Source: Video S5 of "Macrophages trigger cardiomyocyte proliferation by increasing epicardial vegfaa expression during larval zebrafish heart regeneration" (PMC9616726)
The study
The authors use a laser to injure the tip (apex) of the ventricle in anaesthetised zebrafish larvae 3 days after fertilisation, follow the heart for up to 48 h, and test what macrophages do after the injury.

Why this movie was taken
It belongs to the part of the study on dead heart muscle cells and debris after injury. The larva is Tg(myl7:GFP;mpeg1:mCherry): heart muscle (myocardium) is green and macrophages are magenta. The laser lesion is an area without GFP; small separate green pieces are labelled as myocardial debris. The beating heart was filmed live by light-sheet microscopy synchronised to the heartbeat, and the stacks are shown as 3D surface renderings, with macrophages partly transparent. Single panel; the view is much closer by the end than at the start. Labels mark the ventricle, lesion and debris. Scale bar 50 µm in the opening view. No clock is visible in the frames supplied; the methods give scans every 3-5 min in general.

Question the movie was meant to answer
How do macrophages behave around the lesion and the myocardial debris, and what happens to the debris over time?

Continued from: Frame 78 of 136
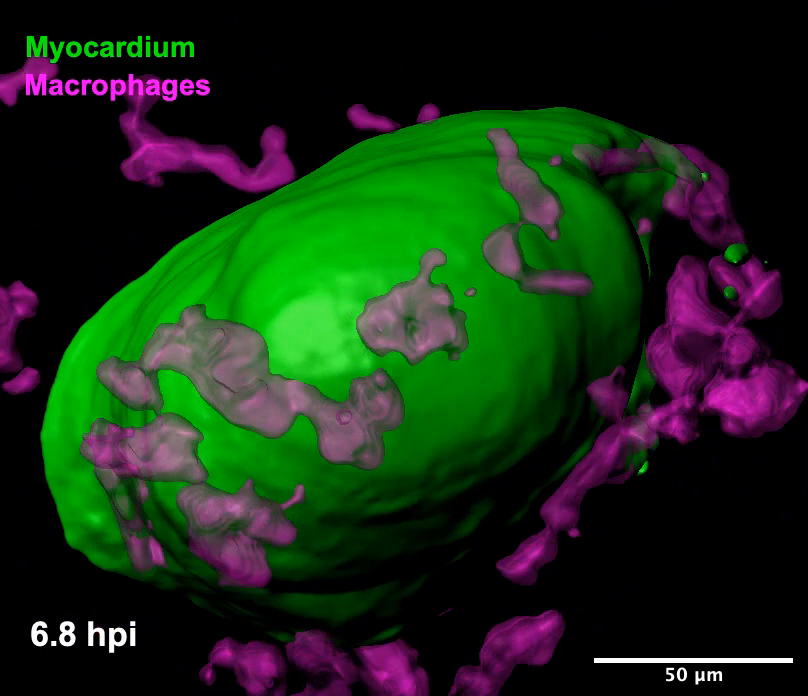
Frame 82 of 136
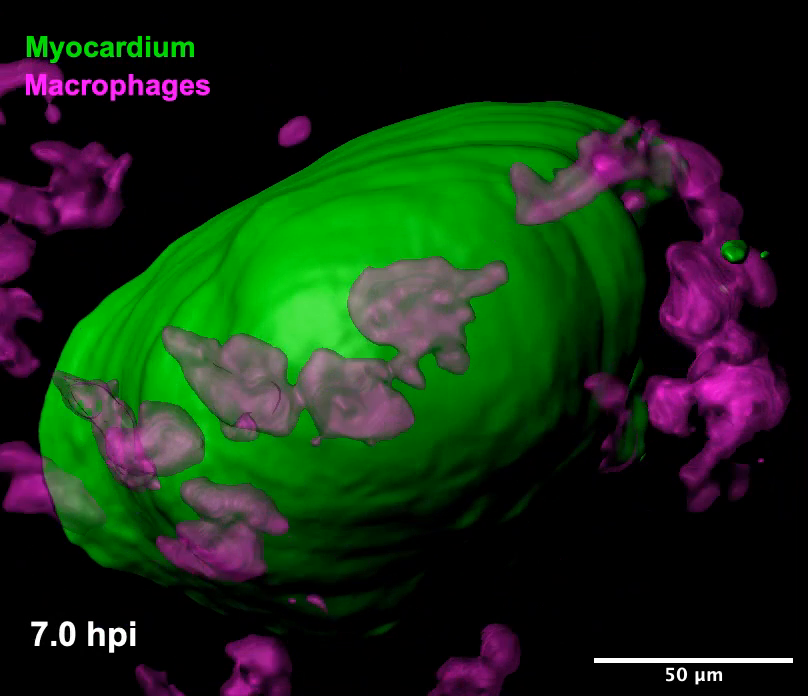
The macrophage near the injured border regains the wound by crawling, so my note that it had lost its hold described only a pause. At 6.9 h it sends a process to the lesion group's upper end. Its body then broadens toward that contact while its trailing arms thin and pinch, and by 7.0 h they are gone, leaving a strap joined to the group. Front attachment followed by rear release suggests traction through the new adhesion, with actomyosin probably retracting the tail.

The basal cell that was advancing apexward stalls against its mid-ventricle neighbour. The ruffled cell beyond them spreads and reaches back, forming a near-continuous chain, so contact may slow crawling. At the lower border, the macrophage chain is gone by 6.9 h. The dim GFP-positive strand remains, but the bright tip at its end, still a sliver at 6.9 h, is lost by 7.0 h with no macrophage over it. This is the clearest loss of debris so far, although where the material went is not seen.

The larger free fragment persists. The second is visible until the first 7.0 h scan, then disappears beside a macrophage; its earlier return makes concealment as likely as uptake.

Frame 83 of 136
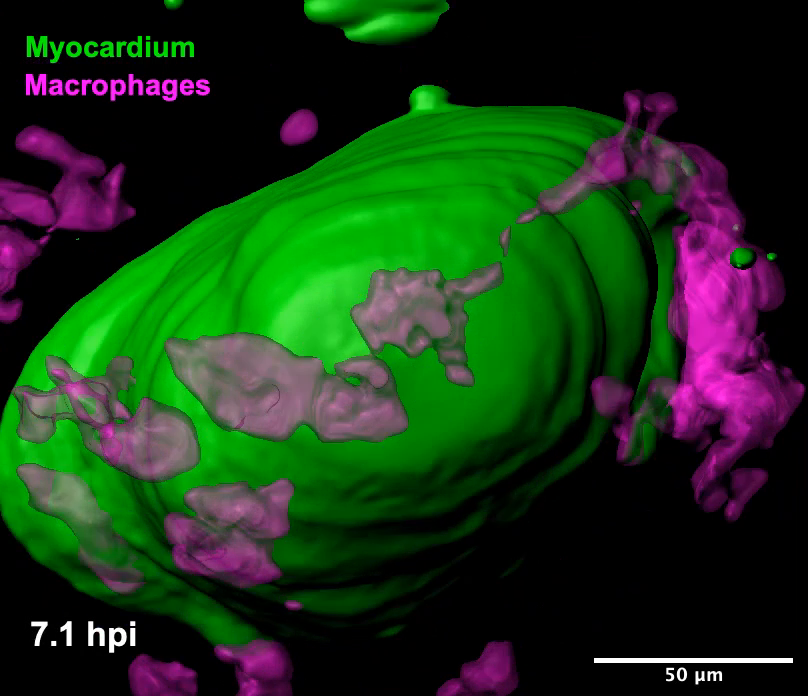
The newly arrived macrophage narrows behind and keeps exploring in front. The strap joined to the lesion group tapers to a tail over intact muscle, with two small pieces strung out between it and the ruffled mid-ventricle cell. This is probably a thin retraction fibre, or a bridge between the two cells, that is partly too faint to render. At the opposite end, two finger-like processes now point away from the heart, so the leading side is still exploring. Beyond the apex, the lesion group appears as one broad, bright mass. The muscle surface also swells by about a fifth in this one scan, so both changes probably reflect signal or rendering level, not cells pulling together or muscle growing.

On intact muscle, the ruffled cell contracts, while the two more basal cells broaden their contact without advancing, consistent with contact-linked stalling. Processes that appear around a cell nearer the base may likewise be faint or deeper cells showing only now.

The large free fragment and lower GFP-positive strand persist against macrophages.

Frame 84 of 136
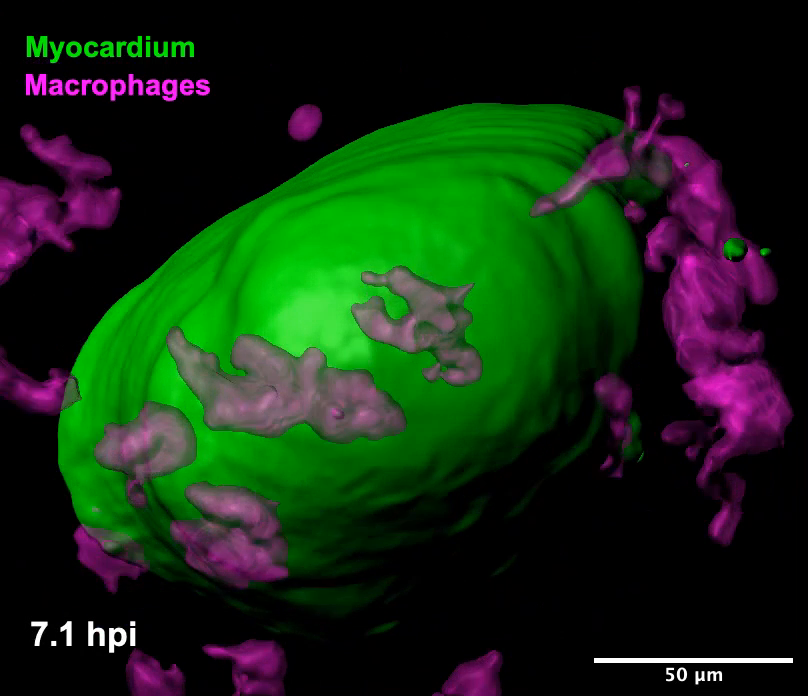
The newly arrived macrophage keeps its place at the wound with only a short tail left on intact muscle, while the ruffled mid-ventricle cell has withdrawn the arm that pointed toward it. The two pieces strung between them are no longer seen. A retraction fibre or bridge could have broken, but the muscle surface returns to its earlier extent in the same scan, so faint signal may simply have dropped out again. The strap's outward fingers thin but persist. The lesion group shows separate lobes and the extra processes near the base vanish, which supports a rendering cause for their appearance one scan earlier.

On the ventricle, the broad sheet notches deeply into lobes yet stays joined to its neighbour, and the ruffled cell opens into branches. Both remodel within minutes without advancing, as expected of local probing.

Both the large free fragment and a small outer one persist against the lesion group. Less of the lower GFP-positive strand shows, but the muscle surface changed too, so this is not evidence of clearance.

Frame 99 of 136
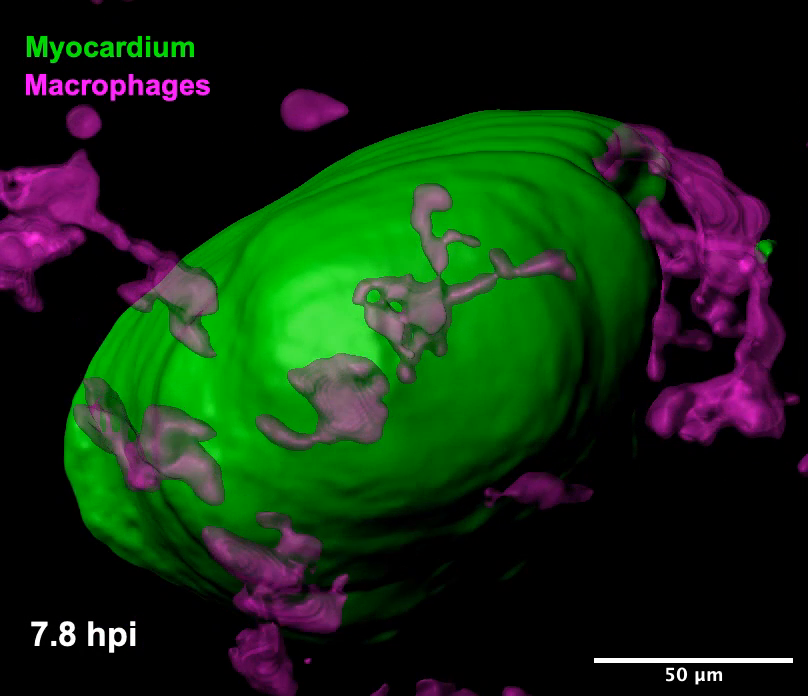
Macrophages leave the lesion in several directions, and the remaining GFP-positive material along its lower border fades after losing its bright tip. The lower strand dims from 7.2 h and is not seen from 7.5 to 7.8 h, apart from a faint line, while the ventricle's GFP surface stays steady. The macrophage beside it moves basally along the lower border, uncovering the site, so concealment is less likely than before. It may have cleared or detached the remnant, but it carries no visible GFP, and signal falling just below the rendering level remains possible. The small free fragment stays absent from 7.2 h. The larger keeps a width of about 5 µm until 7.7 h, then looks slightly smaller against a macrophage at 7.8 h, perhaps only partly covered.

The strap merges into the lesion group by 7.2 h, while a cell from its upper end extends away from the heart and leaves by 7.6 h. The broad sheet's stall was temporary: it separates from its neighbour, then turns back to the upper margin and ends tethered to off-heart cells by a thin bridge. The ruffled cell lengthens a process lesionward without moving its body, suggesting probing rather than commitment.

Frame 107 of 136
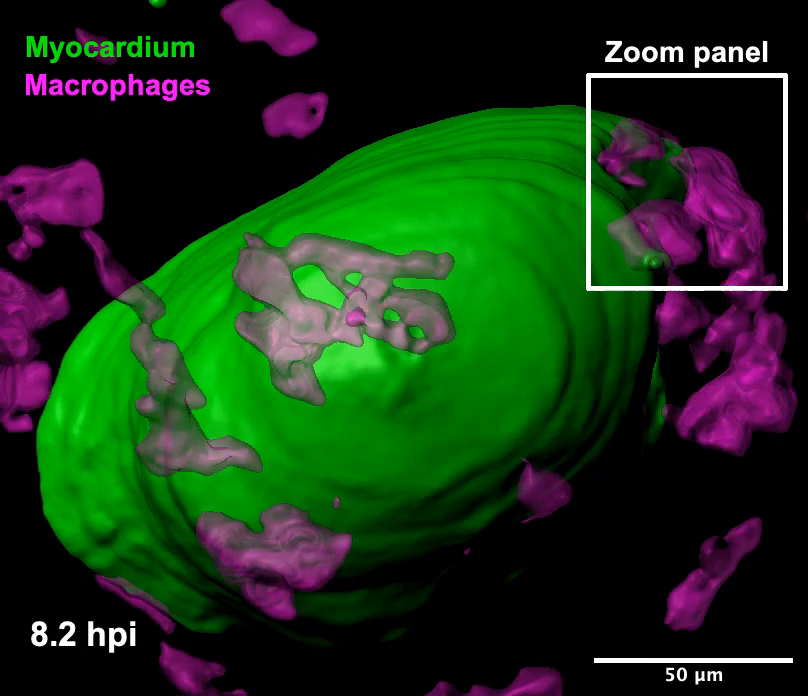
A GFP-positive fragment now travels with lesion macrophages. The larger free piece, on the group's outer side at 7.8 h, is among the cells by 7.9 h, then moves in successive scans to the muscle-side border of the lesion by 8.0 h, nearly 30 µm in about 10 minutes. Only one piece of this size is visible at each step, so it is probably the same one. From 8.1 h it sits in an inner macrophage, at times in a dark-rimmed hollow and partly veiled by the cell's surface, and it shifts with that cell over the injured border. This is the best sign so far of debris being gripped or taken up, though a sealed compartment cannot be seen. At 8.2 h a thin GFP-positive strand reappears along the lower border, in a scan where the whole muscle also renders larger. Some dim remnant therefore remains, rather than having been fully cleared.

On intact muscle, the sheet's tether breaks by 7.9 h and the cell returns from the upper margin, joining mid-ventricle neighbours by 8.0 h. They merge into one apparent sheet, then reopen into branches within minutes, suggesting ruffling and contact rather than fusion. The ruffled cell's lesionward process retracts, supporting probing without commitment.

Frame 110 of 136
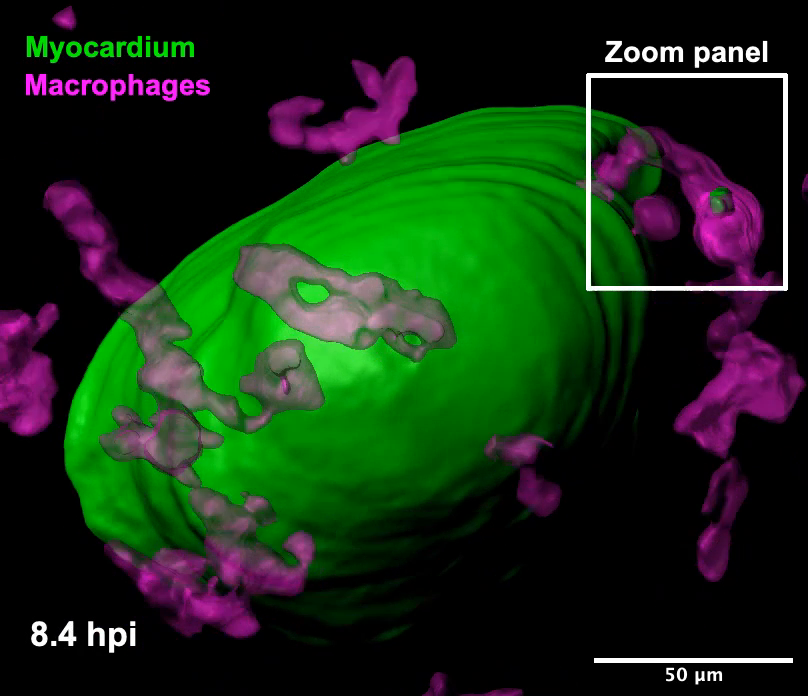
Debris moves from an inner to an outer macrophage's side of the lesion, and the outer cell appears to be engulfing it. At 8.3 h the GFP-positive piece still lies at the muscle-side border of the lesion, in a dark-rimmed pit at the tip of an inner macrophage. By the next scan that site is empty and a similar piece, about 16 µm away, lies where the inner cell meets the elongated outer one. Within one more scan the outer cell swells into a rounded body with the piece in a cup-like opening, as expected if actin-driven membrane is closing around cargo, while the inner cell has become a compact ball without it. No second piece of this size is seen, so the same piece was probably handed over or dropped and regripped, although overlap in depth could mislead. It is still 4-5 µm across and keeps its GFP, so digestion is not evident.

On intact muscle, the mid-ventricle sheet sheds a lower lobe that becomes a separate cell, confirming contact rather than fusion. A basal cell reaches toward it with a thin process, while others gather at the lower base, so patrolling continues without general recruitment.

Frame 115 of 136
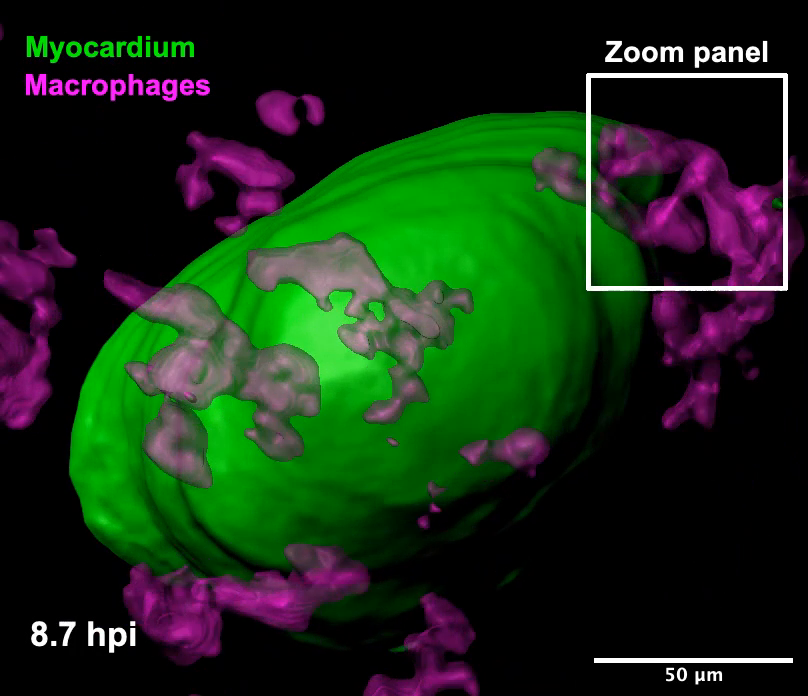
The debris changes hands or breaks up again, and what remains is smaller. Within one scan the rounded outer cell stretches back into a strap, and two small GFP-positive specks lie about 12 µm away among the inner cells. One about 3 µm across remains there at 8.5 h in a dark-rimmed hollow. At 8.6 h a speck shows dimly through the surface of a macrophage, as cargo inside or behind it would, and a tiny piece is then seen on the outer side, farther out at 8.7 h. The visible pieces shrink from 4-5 µm at 8.4 h to 2-3 µm at 8.6-8.7 h while the ventricle's GFP surface stays steady. Break-up and partial digestion would both fit, but macrophages may also cover part of each piece, and its path between cells is less certain here.

The lesion group then opens into a meshwork, joining macrophages beyond the apex, while a lobe extends back onto the injured border. On intact muscle, the mid-ventricle sheet spreads briefly, then retracts into branches reaching apexward, and the basal cells broaden into contact. Above the heart, one apparent cell resolves into two, one C-shaped and nearly stationary, the other reaching back toward the muscle. This is probably separation of touching cells rather than division.

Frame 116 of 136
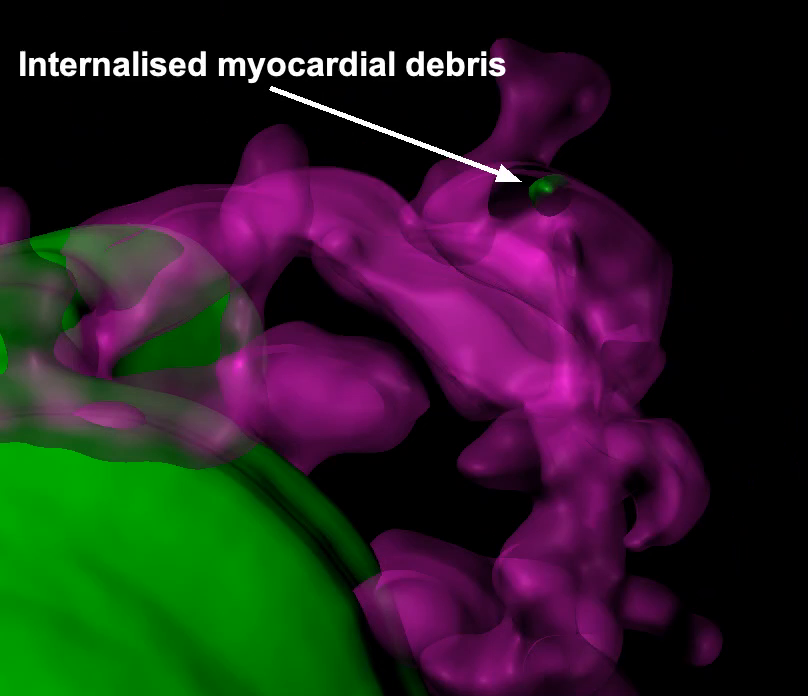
Lesion macrophages have probably taken a piece of dead muscle into one of their cells, as the authors label this debris "internalised". The close view, which appears to be the same state as 8.7 h seen from a new angle, shows a GFP-positive speck set in a hollow of a broad macrophage body on the outer side of the lesion group rather than lying free beside it. It is probably the outer piece from 8.6-8.7 h, about 2 µm across in the wider view. One angle cannot tell a sealed phagosome from a deep, still-open cup, and the dark opening may be a gap in the rendered surface. The remaining GFP suggests that acidification and digestion are incomplete.

Macrophages form an arching meshwork from the injured border, where one spreads over surviving muscle, to this phagocyte, though rendered contact does not prove that the cells are joined.

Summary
Laser injury kills apical heart muscle, and mobile macrophages search the ventricle and handle the remains. By 4.0 h post-injury macrophages already crowd the GFP-negative lesion, with GFP-positive fragments lying beyond it. Over the next hours the lesion group repeatedly loosens and re-forms as cells arrive, leave and change shape. One apparent cell crosses intact muscle to the injured border at about 3 µm/min (5.3-5.6 h). Another stops and restarts before joining the group by 7.0 h, and one arrives from outside the heart by 6.5 h. Many others patrol the muscle without heading for the wound.

Debris changes much more slowly, and not all pieces alike. Two free fragments come together at about 4.7 h as a piece 5-6 µm across, which persists beside macrophages until 7.8 h. Meanwhile the bright lobe of a GFP-positive remnant at the lesion's lower border shrinks, clearly from 6.2 h, and is gone by 7.0 h. From 7.8 h the free piece moves in among macrophages, sits in hollows of successive cells, and is replaced by smaller specks. At about 8.7 h one about 2 µm across lies in a macrophage body, probably engulfed. Wound signals and actin-driven crawling would explain the traffic, but neither was measured.

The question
The movie answers this partly. Macrophages gather around the lesion and repeatedly touch debris, but come and go rather than simply accumulating (frames 1, 46, 71 and 84). Most contacts produce no visible uptake. One remnant's bright lobe disappears beside macrophages (frames 66-82), though its removal by a cell is not seen. A free fragment can be followed with fair confidence from outside the group into contact with inner and outer macrophages (frames 99-110). Its link to the smaller specks that follow, one ending apparently inside a cell (frames 111-116, labelled "internalised" by the authors), is less certain. A surface rendering cannot separate a sealed phagosome from an open cup. Shrinkage fits break-up or digestion, but the last piece still carries GFP, so complete digestion is not shown. Nor is complete clearance, or a need for macrophages in removing debris.

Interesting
1. Contact with debris far outlasts uptake: the larger free fragment keeps its size for about three hours, then is moved and reduced within an hour. Fragments may lack enough "eat-me" signal at first, or macrophages may fail to grip them. I am fairly sure of the delay, not its cause. A phosphatidylserine sensor imaged with a macrophage membrane marker would test whether exposure precedes uptake.

2. Macrophages patrol intact muscle, and only some turn to the wound, even from similar places. In another study of this injury, macrophages crawled on the ventricle no faster than in uninjured hearts but stayed longer, and most early arrivals came from around the pericardium (PMC7604347). Injury may therefore act mainly by holding cells that already patrol. The uneven response here is clear, though individual identities are sometimes uncertain. Photoconverting cells before injury, with uninjured hearts as controls, would separate origin from ordinary patrolling.

3. Debris may be passed between macrophages and broken up before final uptake. At 8.3-8.4 h a piece 4-5 µm across leaves an inner macrophage and appears in an outer one; pieces seen at 8.6-8.7 h are only 2-3 µm. My confidence is moderate for the movement and low for true handover, because cells overlap in depth and may hide part of a piece. Photoconverting one fragment, labelling macrophages individually and scanning faster in optical sections would test this; a pH-sensitive reporter would show phagosome acidification.

